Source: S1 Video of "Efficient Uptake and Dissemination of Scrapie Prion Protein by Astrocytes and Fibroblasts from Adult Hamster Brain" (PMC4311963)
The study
The authors culture neurons and non-neuronal cells from the brains of adult Syrian golden hamsters, add fluorescently labelled scrapie prion protein (PrPres), and follow by live confocal imaging how the different cell types handle it over hours to days.

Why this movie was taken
It is an example of one neuron in a neuron-enriched culture, 5 h after exposure to PrPres. The PrPres was purified from brains of hamsters infected with the 263K scrapie strain, tagged with Alexa Fluor 647 and sonicated into small aggregates before being added to the medium. Single panel, greyscale: the only signal is the labelled PrPres (white); the cell itself is not stained. The fixed white arrowheads mark out three separate neurites (one at the top, one at about 10 o'clock, one at lower left); they are overlays. One focal plane near the coverslip. 121 frames, about 0.7 s apart, printed clock 0 to about 82 s. Scale bar 5 µm.

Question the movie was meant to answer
Where is the labelled PrPres in relation to the neuron's cell body and neurites, and how does its position behave over time?

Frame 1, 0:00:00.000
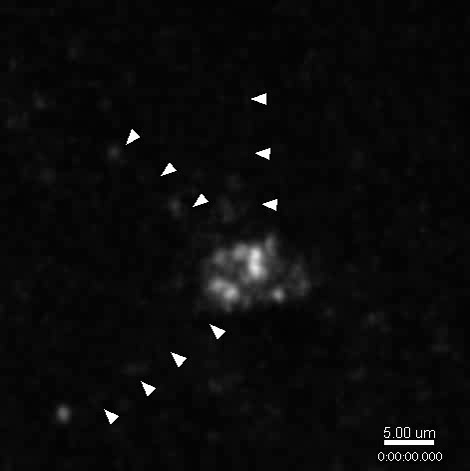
The neuron here is known only from its cargo: labelled PrPres marks the aggregates, while plasma membrane, nucleus and cytoskeleton are unstained, so the three neurites are known from the arrowheads. PrPres is the misfolded, protease-resistant form of the prion protein, which can convert the host's normal PrPC, a GPI-anchored surface protein. In other neuronal cultures, added aggregates bind the surface, enter by endocytosis and pass into endosomes and lysosomes, which degrade them poorly. Endosomes ride microtubules by dynein and kinesin, at around a micrometre per second in neurites, so cargo in transit could cross several micrometres during this 82 s recording. The experiment asks whether PrPres stays in the soma or travels along the neurites.

Five hours after exposure, this neuron holds most of its detectable PrPres in a cluster roughly 10 by 7 µm, where the neurites converge, as expected for a soma. The cluster resolves into separate and merging puncta of unequal brightness, probably endolysosomes loaded with different amounts, though aggregates still stuck to the surface would look similar. The marked neurites are almost empty, with only faint specks beside the upper-left one. A brighter isolated spot lies near the far end of the lower-left neurite; without a membrane stain, it could be inside that neurite or stuck to the coverslip. One frame cannot show which puncta move.

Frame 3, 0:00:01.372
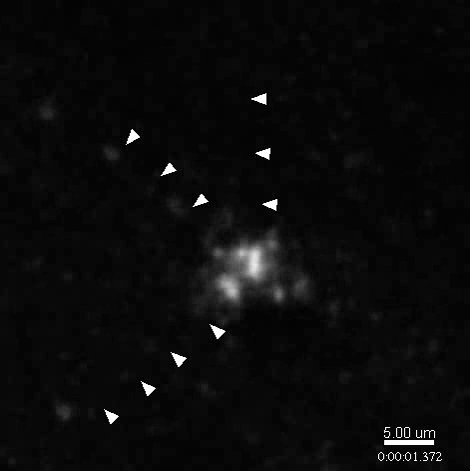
Within this neuron's soma, PrPres-bearing compartments probably jostle locally while the store as a whole stays put, and none can be followed leaving it. The brightest central pair and the punctum at the cluster's lower edge hold their positions over 1.4 s. At the lower left of the cluster, one of two neighbouring puncta shifts roughly half a micrometre toward the cluster's centre, and the pair now overlaps. A brief motor-driven step of an endolysosome would fit, as would confined jiggling in crowded cytoplasm or a small change in depth. Overlap in one focal plane does not show fusion, and surface-bound aggregates are still possible. Fainter puncta around the cluster blur or sharpen, probably by moving through focus.

The marked neurites still carry no clear travelling cargo. Beyond the lower-left neurite, the isolated spot dims but stays within a fraction of a micrometre, so it shows no directed transport so far.

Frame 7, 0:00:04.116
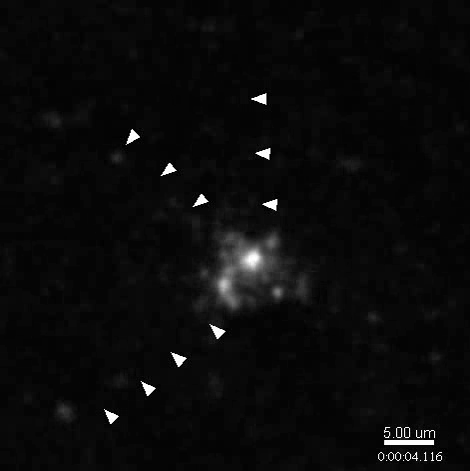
Within the soma, PrPres-loaded compartments are rearranging over distances of about a micrometre, while the store as a whole stays put. The brightest central pair, which held still earlier, draws together over about 2 s into a single compact spot that then persists. Because this spot is brighter than either partner was, the puncta more likely converged than one simply left focus. Opposing or short motor-driven runs would cover that distance easily, and docking or fusion of late endosomes and lysosomes is possible, but stacking in depth would look the same.

The lower-left pair stretches, then reshapes into a bright punctum with a fainter curved tail. Its members cannot be identified reliably through this, so the change could be one compartment moving or several shifting through focus. The punctum at the cluster's lower edge barely moves, so these rearrangements are local rather than whole-cell drift. No cargo visibly enters the neurites. The isolated spot beyond the lower-left one makes a brief excursion of about 1 µm toward the soma and is back by 3.4 s, so it is not firmly fixed, though it makes no net progress.

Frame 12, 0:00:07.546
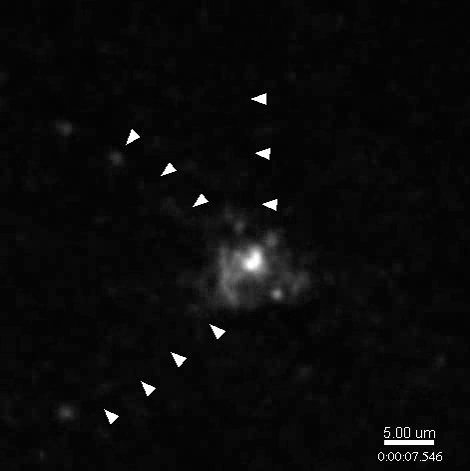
PrPres-loaded compartments keep regrouping within the soma, and none is exported along a neurite. A fainter punctum on the upper side of the bright central one appears to close in on it within about 2 s. The combined signal then stretches toward the upper right and ends as two touching lobes. These lobes could be docked endolysosomes or the earlier pair partly separating again, so the single spot I described as persisting is not evidence of fusion.

The lower-left punctum and its tail resolve into two puncta, then fade into a diffuse band over about 1.4 s. Bleaching is unlikely, because the punctum at the lower edge stays bright and nearly fixed; the compartments probably moved out of focus or dispersed.

A faint punctum becomes visible between the soma store and the bases of the upper two neurites, then holds still for over a second, so it is not yet travelling outward. Specks near the upper-left and lower-left neurites show no directed transport.

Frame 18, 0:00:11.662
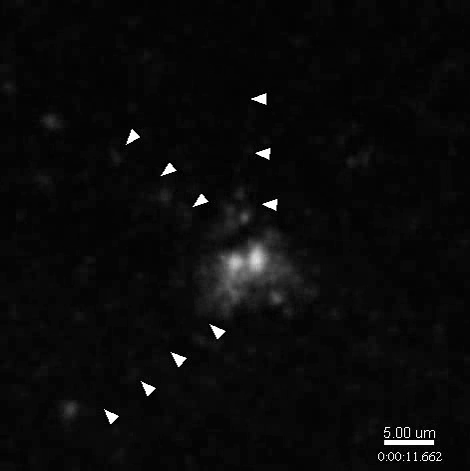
Inside the soma, PrPres-loaded compartments separate again, so their earlier close contact was reversible. The two touching lobes stay together until about 8.9 s. The lower-left one then moves away from its partner, and by 11.7 s they are distinct puncta about 2 µm apart, each dimmer than the combined signal. Most of the parting takes about 1.4 s, at up to roughly 1 µm/s, which suits a motor-driven endolysosome better than slow diffusion, though no track is visible. This favours overlap or brief docking over full fusion.

Cargo also starts outward toward the upper neurite. The punctum above the soma advances a little over 1 µm by about 9.6 s and stretches outward; from 11.0 s a fainter speck lies about 2 µm beyond it, just past the innermost arrowhead, probably having split off or passed it. The lower-edge punctum dims but shifts only about half a micrometre. Signal spreads diffusely toward the base of the lower-left neurite, without a punctum entering it.

Beyond the upper-left neurite's marked end, a dim speck wanders 1–2 µm away from the soma; it could be neuritic cargo or a loose aggregate.

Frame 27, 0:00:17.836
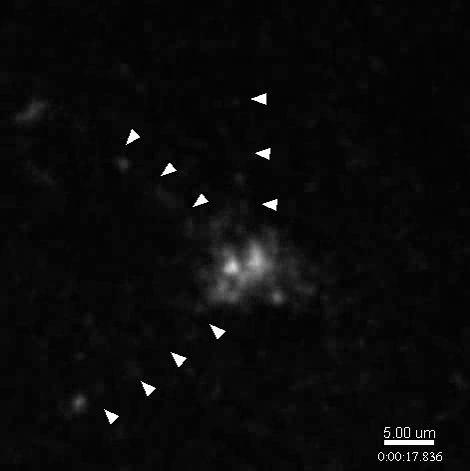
PrPres-bearing cargo moves in two neurites while the soma settles into local jostling. In the upper neurite, the faint speck beyond the innermost arrowhead advances a further 1.5 µm outward by 13.7 s, then parks, so a small load has entered this neurite from near the soma; kinesin would be the likely motor. The brighter punctum behind it fades without following.

The isolated spot by the lower-left neurite completes a step of roughly 2 µm toward the soma between 11.0 and 13.0 s, parallel to the neurite, then stalls. This argues against firm attachment to the coverslip. A speck beside the outer upper-left neurite also moves about 1 µm inward before pausing. Brief dynein-driven runs would fit, but so would loosely tethered aggregates.

In the soma, the two central puncta stay apart, about 2–2.5 µm from each other, for the full 6 s, which further weakens fusion as the explanation for their earlier contact. The partner on the right loses its sharp core, most likely by moving in depth. The lower-edge punctum is nearly fixed, so the neuron itself is not drifting. Diffuse signal near the lower-left neurite's base retracts into granular patches within the soma, so it was not the start of export.

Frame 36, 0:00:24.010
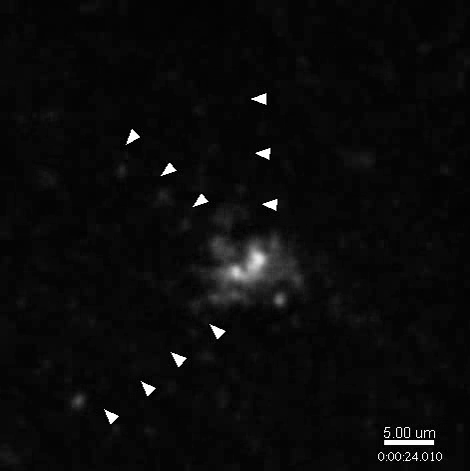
PrPres-loaded compartments inside the soma stay clustered but become more closely linked. The left central punctum moves about 0.7 µm inward and downward, and from about 20.6 s a curved band of signal joins it to its partner, persisting to 24 s. The two bright cores remain roughly 2.5 µm apart, so this is not fusion. Smaller endolysosomes have probably gathered between them or come into focus; a tubular connection is possible, but it could not be told from a row of unresolved vesicles. The partner regains its sharp core, supporting movement in depth rather than cargo loss or bleaching.

In the upper neurite, the small outbound load turns round: it stays parked beyond the innermost arrowhead until about 21.3 s, then backs about 1 µm toward the soma by 24 s. A switch from kinesin to dynein would explain this.

The isolated spot by the lower-left neurite only wobbles by about half a micrometre, so its earlier inward shift has not become sustained transport. Beside the upper-left neurite, one speck shifts under 1 µm inward while fading, and another flickers in place, so neither shows a convincing run.

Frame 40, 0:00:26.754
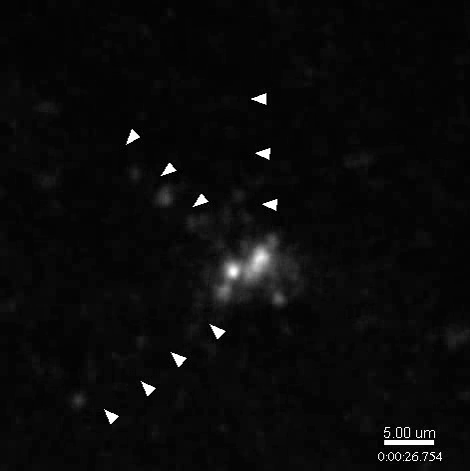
PrPres-loaded cargo probably runs outward along the inner upper-left neurite, while the soma regroups. Faint signal forms a streak from the neurite's base at 25.4 s; a compact spot then stands between the two inner arrowheads, its brightest part having advanced about 1.6 µm in 1.4 s. The spot is about twice as bright as the dim speck seen there before, so cargo arriving from nearer the soma fits better than that speck refocusing, although a streak lasting one frame leaves some doubt. The outer speck steps about 1 µm obliquely inward, mostly within 0.7 s, then pauses. In the upper neurite, the returning speck creeps a further half micrometre inward.

In the soma, the band linking the two central puncta breaks up. A darker gap opens by about 24.7 s, narrows, and is clear again at 26.8 s, which favours a passing row of vesicles over a stable tubular connection. The left punctum becomes a compact, brighter spot with little displacement, probably by moving into focus or gathering smaller cargo, while its partner elongates away from it. Below the left punctum, granular signal condenses into a distinct punctum but stops short of the lower-left neurite. The spot by the lower-left neurite stays put and dims.

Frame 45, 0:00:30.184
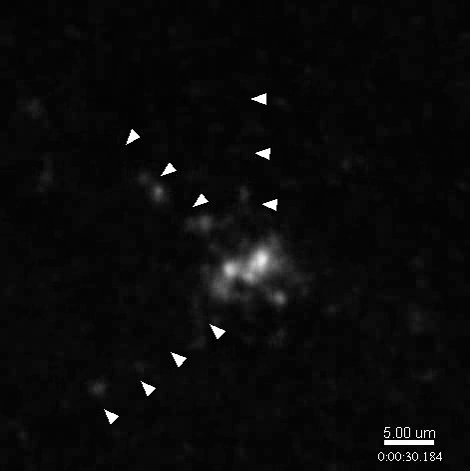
The compartment or aggregate beside the outer lower-left neurite makes the clearest directed run so far, toward the soma. It stays put until about 28.8 s, then covers roughly 2.3 µm in 1.4 s, nearly parallel to the neurite and at about 1.7 µm/s. This pause-then-run pattern is much as expected for dynein-driven endosomal transport and weakens the loose-tether explanation for its earlier shift, although neither the membrane nor microtubule polarity is visible.

Along the upper-left neurite, the outer speck moves about 1 µm inward while the inner one shifts slightly outward, so the two draw closer. A faint streak between the soma and this neurite's base at 28.8 s becomes a compact spot by 30.2 s; cargo may be leaving the soma, but a dim speck was already nearby.

In the soma, the left central punctum dims and broadens as its partner sharpens, with a small punctum now resolved between them. The lower-edge punctum remains nearly fixed, so the inward run is not cell drift.

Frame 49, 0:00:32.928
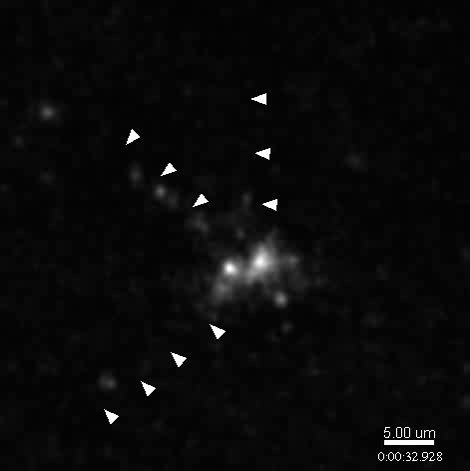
PrPres-bearing cargo beside the outer lower-left neurite keeps heading toward the soma, but slower: about 1.1 µm over 2.7 s, roughly 0.4 µm/s, again nearly parallel to the neurite. It has now advanced more than 3 µm since 28.8 s without turning back, which strengthens the case for dynein-driven transport. The slowing could reflect motor detachment, opposing kinesin or crowding.

The upper-left neurite holds a short string of faint specks rather than a stream. The outer one shifts about 0.8 µm outward, and the inner signal resolves into two specks about 1.5 µm apart. The spot at the neurite's base dims and broadens without advancing, so it was not clear export. A speck well beyond this neurite brightens and moves about 1 µm, mostly in the first 0.7 s, but lies off the marked path.

In the soma, the left central punctum sharpens in place, probably by refocusing, while the small punctum beside its partner blurs into a tail. The lower-edge punctum stays fixed.

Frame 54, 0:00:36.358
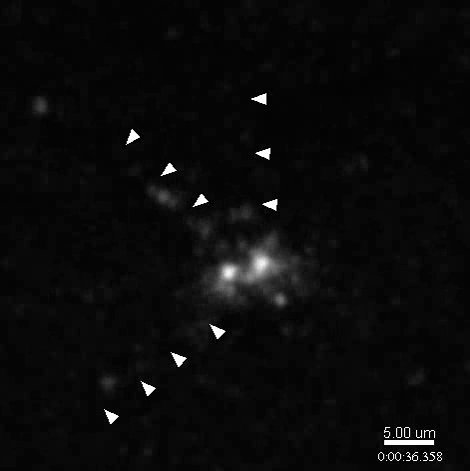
PrPres-bearing cargo in the upper-left neurite now makes a clear inward run. After holding until about 33.6 s, the outer speck advances step by step for roughly 2–2.5 µm, parallel to the marked path and at just under 1 µm/s, until it abuts the inner specks as a compact row. Having just shifted outward, it seems to have reversed, which suits an endosome carrying both kinesin and dynein better than a drifting aggregate. Its inner neighbour also shifts inward, by less than 1 µm. Contact in this row does not show fusion. In the upper neurite, the returning speck reaches the granular signal at the neurite's base, ending its excursion.

The cargo beside the lower-left neurite stalls, staying within about 0.3 µm, so inward transport is intermittent. At this neurite's other end, a faint punctum becomes distinct beside the innermost arrowhead from 35.0 s, though it has not yet clearly moved outward. The speck far beyond the upper-left neurite shifts about 1.5 µm outward and then wanders.

In the soma, the two central puncta shift less than half a micrometre, and granular signal below the left one blurs. The nearly fixed lower-edge punctum rules out whole-cell drift.

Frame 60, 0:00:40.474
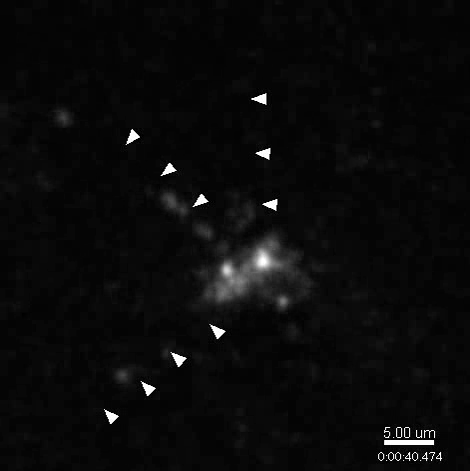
PrPres-bearing cargo travels outward from the base of the lower-left neurite. The faint punctum beside the innermost arrowhead advances about 3.5 µm along the marked path in 4 s, at nearly 1 µm/s, and reaches the next arrowhead by about 40.5 s. Kinesin would be the likely motor, although the punctum's crossing from the soma was not resolved. The older, brighter cargo in the same neurite ends its stall and moves about 1.5 µm inward, mostly in the last 1.4 s. The two therefore approach each other from opposite ends, so this neurite carries traffic both ways at once, which neither drift nor flow could produce.

Beyond the upper-left neurite's marked end, a speck holds still until about 38.4 s, then covers roughly 2.7 µm in 2 s, speeding up to well over 1 µm/s as it heads for the outermost arrowhead. This run suggests an endosome in an unmarked continuation of that neurite. Farther in, the row of specks creeps about 1 µm inward, while the spot at the neurite's base sharpens in place.

In the soma, the left central punctum dims as granular signal spreads below it and toward its partner, probably smaller endolysosomes moving into focus or redistributing.

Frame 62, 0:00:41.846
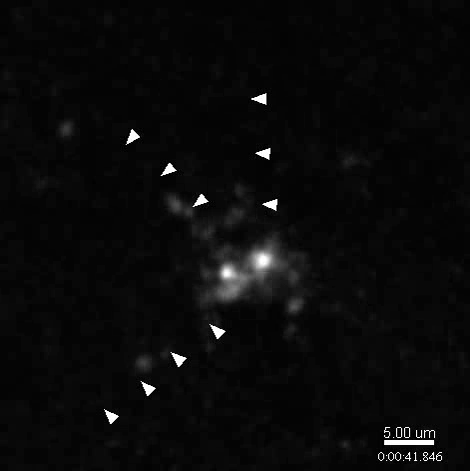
PrPres-bearing cargo in the lower-left neurite makes its fastest run yet toward the soma, covering about 2.4 µm in 1.4 s, roughly 1.5 µm of it in the first 0.7 s. It has advanced about 7.5 µm since 28.8 s along the marked path, with stalls but no lasting reversal. Such persistence fits a dynein-driven endosome and leaves little room for a loose aggregate. The smaller outbound punctum in the same neurite has parked near the next arrowhead, and the gap between them closes to about 2 µm.

At the upper neurite's base, signal separates from a granular, ring-like patch and stands just beyond the innermost arrowhead at 41.2 s, which could be the start of an outward run.

In the soma, the long-fixed lower-edge punctum holds until 41.2 s. A dimmer, broader spot then lies about 1 µm farther outward, so the punctum probably took a motor-driven step, though a neighbour entering focus as it left could look the same. The two central puncta barely move, which rules out whole-cell drift.

At the upper-left neurite's base, the compact spot stretches briefly toward the soma, then fades into a patch, so entry is unproven. The speck beyond that neurite continues about 1 µm obliquely inward, still compatible with an unmarked continuation.

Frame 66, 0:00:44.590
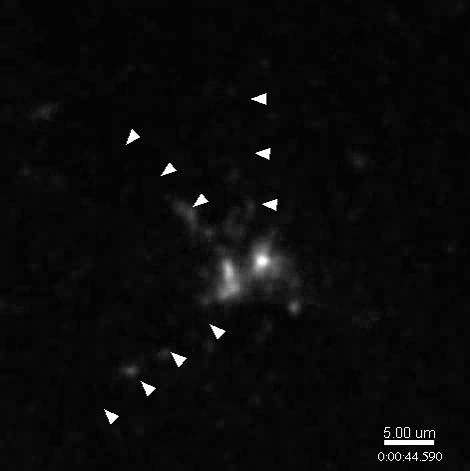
PrPres-bearing cargo in the lower-left neurite reverses just after nearly meeting the smaller outbound punctum. A final inward shift of about 0.6 µm brings it within 1.7 µm of that punctum at 42.5 s; it then travels roughly 2 µm away from the soma in 2 s, along the marked path, slowing from about 1.5 to 0.6 µm/s, while the punctum stays parked. An opposing motor, probably kinesin, took over. Crowding or an obstacle at this spot may have prompted it, but one encounter cannot show that. The reversal ends the cargo's persistent inward progress and still argues against a loose aggregate.

In the upper neurite, a faint speck leaves the granular signal at the base, moves nearly 2 µm outward past the innermost arrowhead by 43.2 s, then pauses.

Beyond the upper-left neurite, the speck briefly moves inward, then runs about 3.5 µm outward in 1.4 s, roughly in line with the neurite, which supports an unmarked continuation. In the upper-left neurite, the inner specks blur into a streak closer to the basal speck, which stays put, so delivery to the soma is unproven.

In the soma, the left central punctum dims and elongates into the granular patch below it, while the link to its stationary partner thins. Fusion cannot be told from overlap. The near-fixed lower-edge punctum excludes whole-cell drift.

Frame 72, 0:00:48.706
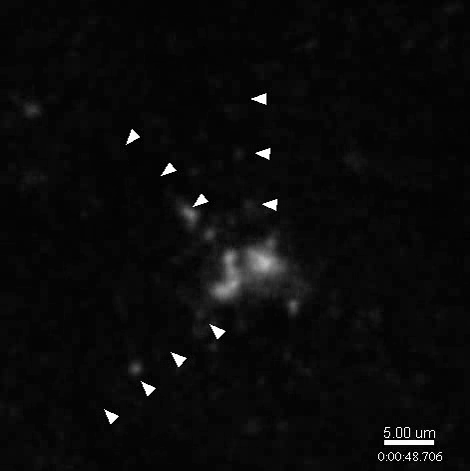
PrPres-bearing cargo moves outward in the upper neurite while the small load in the lower-left neurite turns back. The upper speck ends its pause after about 45.3 s and advances roughly 2 µm to the middle arrowhead by 48.7 s, at about 0.6 µm/s along the marked path, as kinesin-driven transport would. In the lower-left neurite, the parked punctum retreats nearly 4 µm between 45.3 and 48.0 s and merges into haze at the neurite's base. The brighter cargo there ends its outward run and creeps only about 0.6 µm inward, as if its motors were nearly balanced or detached.

In the soma, compartments gather around the right central punctum. A small punctum above it holds until about 46.6 s, then by 47.3 s its signal lies about 1 µm closer and joins the upper edge. The partner then broadens and loses its sharp core. Crowding of endolysosomes plus a change in depth would explain this; fusion remains unproven. The left stack bends into a hook pointing toward the lower-left neurite. The lower-edge punctum stays at its new position, consistent with a completed step.

The speck beyond the upper-left neurite shuttles 2 µm out and partway back. The upper-left neurite's streak condenses into a compact spot without moving inward, while its basal speck stays put.

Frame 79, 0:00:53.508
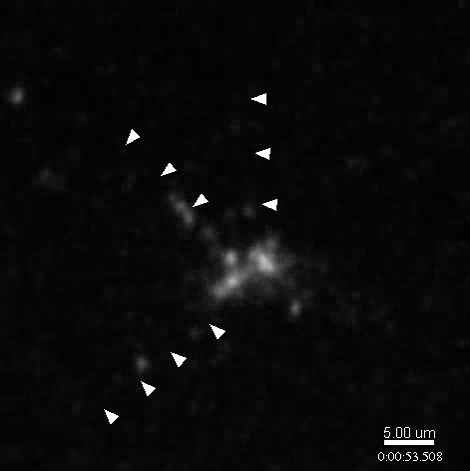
PrPres-bearing cargo keeps travelling outward along the upper neurite. The speck passes the middle arrowhead and covers about 2.6 µm in 4.8 s, slowly at first and then at close to 1 µm/s from about 51.5 s, brightening as it goes, probably by coming into better focus. It follows the marked path without turning back, which fits kinesin-driven export toward the neurite's tip.

Inside the soma, the left-hand stack comes apart. Its upper punctum stays in place while the signal below thins, leaving the punctum separate by about 52 s. The lower limb changes from a hook into an oblique band reaching toward the right central punctum, and its brightest part now lies more than 1 µm closer to the soma's centre. The hook toward the lower-left neurite was therefore not the start of export. The lower-edge punctum barely moves.

In the upper-left neurite, the compact spot spreads outward into two specks about 2 µm apart, which later draw closer. Its cargo had therefore clustered without lasting fusion. The basal speck dims in place.

The lower-left cargo creeps about 0.8 µm inward, mostly after 50.8 s, still too little to count as a renewed run. The far speck wanders and fades, then reappears about 2 µm farther out within the final 0.7 s, too abruptly to be identified with confidence as the same particle.

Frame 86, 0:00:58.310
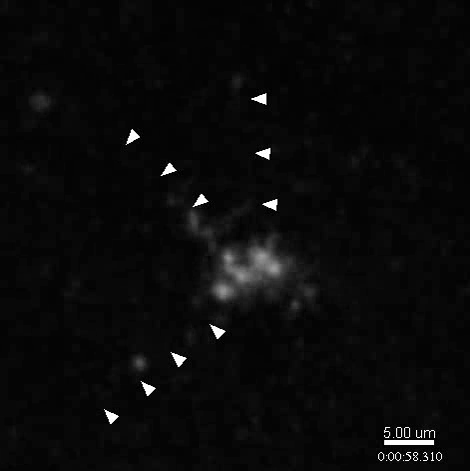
PrPres-bearing cargo completes an outward run along the upper neurite, the clearest export in the recording so far. The speck covers about 4.6 µm in 4.8 s, close to 1 µm/s, and passes the outermost arrowhead at about 56.3 s. Since leaving the neurite's base near 41 s it has gone about 11 µm without turning back, which fits kinesin-driven transport. The step from soma into neurite was hidden in granular signal.

In the upper-left neurite, cargo comes right up to the soma. Its two specks become one, which slips about 1 µm inward, while faint signal fills the neurite base and reads as a thin thread reaching the soma at about 56.3 s. Retrograde delivery of small endosomes would fit, but no punctum can be followed across, and signal coming into focus could also bridge the gap.

In the soma, the left oblique band breaks up. Its lower end spreads, then condenses almost in place by 57.6 s, while its brightest part ends about 1 µm nearer the centre. The right central punctum resolves into two lobes about 1.7 µm apart, so it had probably been several endolysosomes packed together rather than fused.

The lower-left cargo stalls, and the lower-edge punctum dims in place. The far speck returns about 2 µm toward the cell, mostly in the last 1.4 s, and blurs.

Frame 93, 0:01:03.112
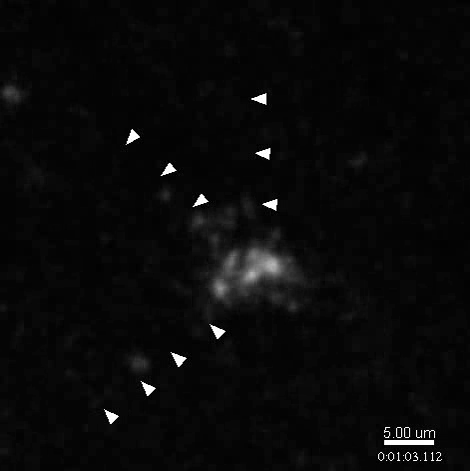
PrPres-loaded compartments on the right of the soma pack together again, so the two lobes separated only briefly. The lobes stay distinct until about 59.7 s, blur into one mass, and become a single bright spot by 61.7 s. Meanwhile the central punctum shifts about 0.8 µm toward it, and a band bridges them while their cores remain about 2 µm apart. Clustering of endolysosomes explains this without fusion. The upper-left punctum stretches in place, while the lower-left and lower-edge puncta barely move.

The exported speck continues beyond the upper neurite's last arrowhead, roughly 2.5 µm farther by 61.7 s, in line with the marked path but fading in and out.

In the upper-left neurite, a speck now stands apart, about 3 µm outward of the basal signal, and edges under 1 µm farther out. The basal signal alternates between separate specks and a thread reaching the soma; this weakens my suggestion of retrograde delivery. A faint speck beside the lower-left neurite's innermost arrowhead stays within about 1 µm and briefly blurs into a streak, so it shows no export.

The lower-left cargo remains stalled. The far speck jumps about 1.5 µm outward, then wanders to a net 3 µm, largely in line with the upper-left neurite.

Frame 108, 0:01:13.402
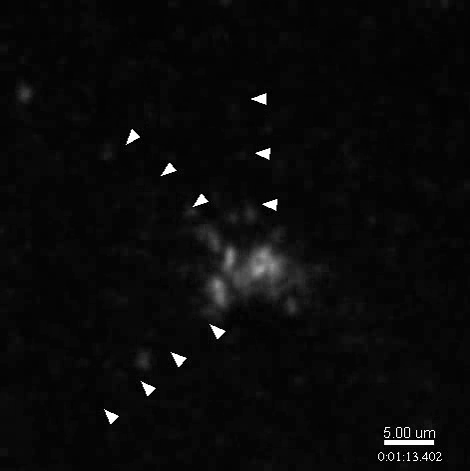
PrPres-bearing cargo moves along both upper neurites, while the lower-left traffic stays parked. The exported speck in the upper neurite's line is seen again about 1.5 µm farther out at 64.5 s. Faint detections then continue outward toward the edge of the view until about 72 s, so export probably persisted, though the late part is weak.

In the upper-left neurite, the detached speck holds until about 65 s, then returns roughly 3.5 µm toward the soma by 73.4 s, mostly after 69 s at about 0.6 µm/s, and rejoins the basal signal. That is a traceable inward run, suited to dynein. Threads and specks closer to the soma keep alternating.

At the lower-left neurite's base, the faint speck beside the innermost arrowhead stays within about 1 µm and fades after about 71 s. Granular signal briefly fills the base at 68.6 s, but none advances outward. The lower-left cargo remains stalled.

In the soma, the lower-left punctum stretches into a two-lobed body, probably neighbouring endolysosomes pulling slightly apart, while the right-hand cluster broadens, loses its bright edge and separates from the left puncta. The fixed lower-edge punctum excludes cell drift. The far speck shuttles about 2 µm inward, back, and inward again, mostly along one line, which suits confinement in an unmarked continuation of the upper-left neurite better than a free aggregate.

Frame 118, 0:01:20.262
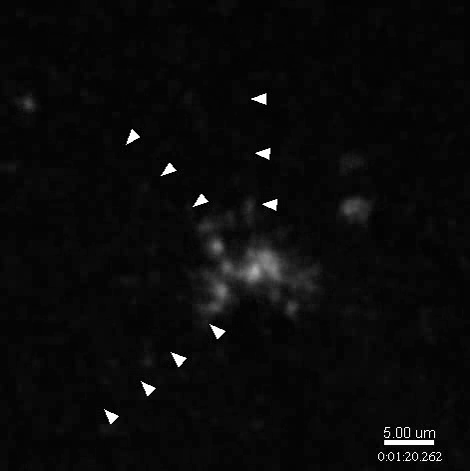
PrPres-loaded compartments rearrange on the soma's upper-left side. The elongated punctum holds its place until about 76.8 s, then shifts about 1 µm toward the lower-left and dims by more than half. Meanwhile a dim punctum already sitting at the upper-left neurite's base brightens more than twofold between 76.8 and 78.9 s, leaving two spots about 2.3 µm apart. Cargo may have passed from one to the other by a short motor-driven step, but because the outer site was already occupied, a change in depth or convergence of smaller endolysosomes fits equally well. The outer spot then stalls, so it is not export. In the right-hand cluster, a compact core re-emerges beside a curved band, while the lower-left two-lobed body becomes a punctum with a tail that stops at the neurite's base. The lower-edge punctum keeps its place.

The lower-left cargo stays near its place but dims, and almost vanishes at 80.3 s, probably by leaving focus, while the far speck merely wanders.

A faint patch crosses sideways away from the upper neurite, rather than along it. By 80.3 s a broad, blurred body lies about 10 µm from the soma's right-hand cluster, beyond the marked neurites. With no track from the soma, it is more likely a free aggregate drifting into the plane than exported cargo, though an unmarked process cannot be excluded.

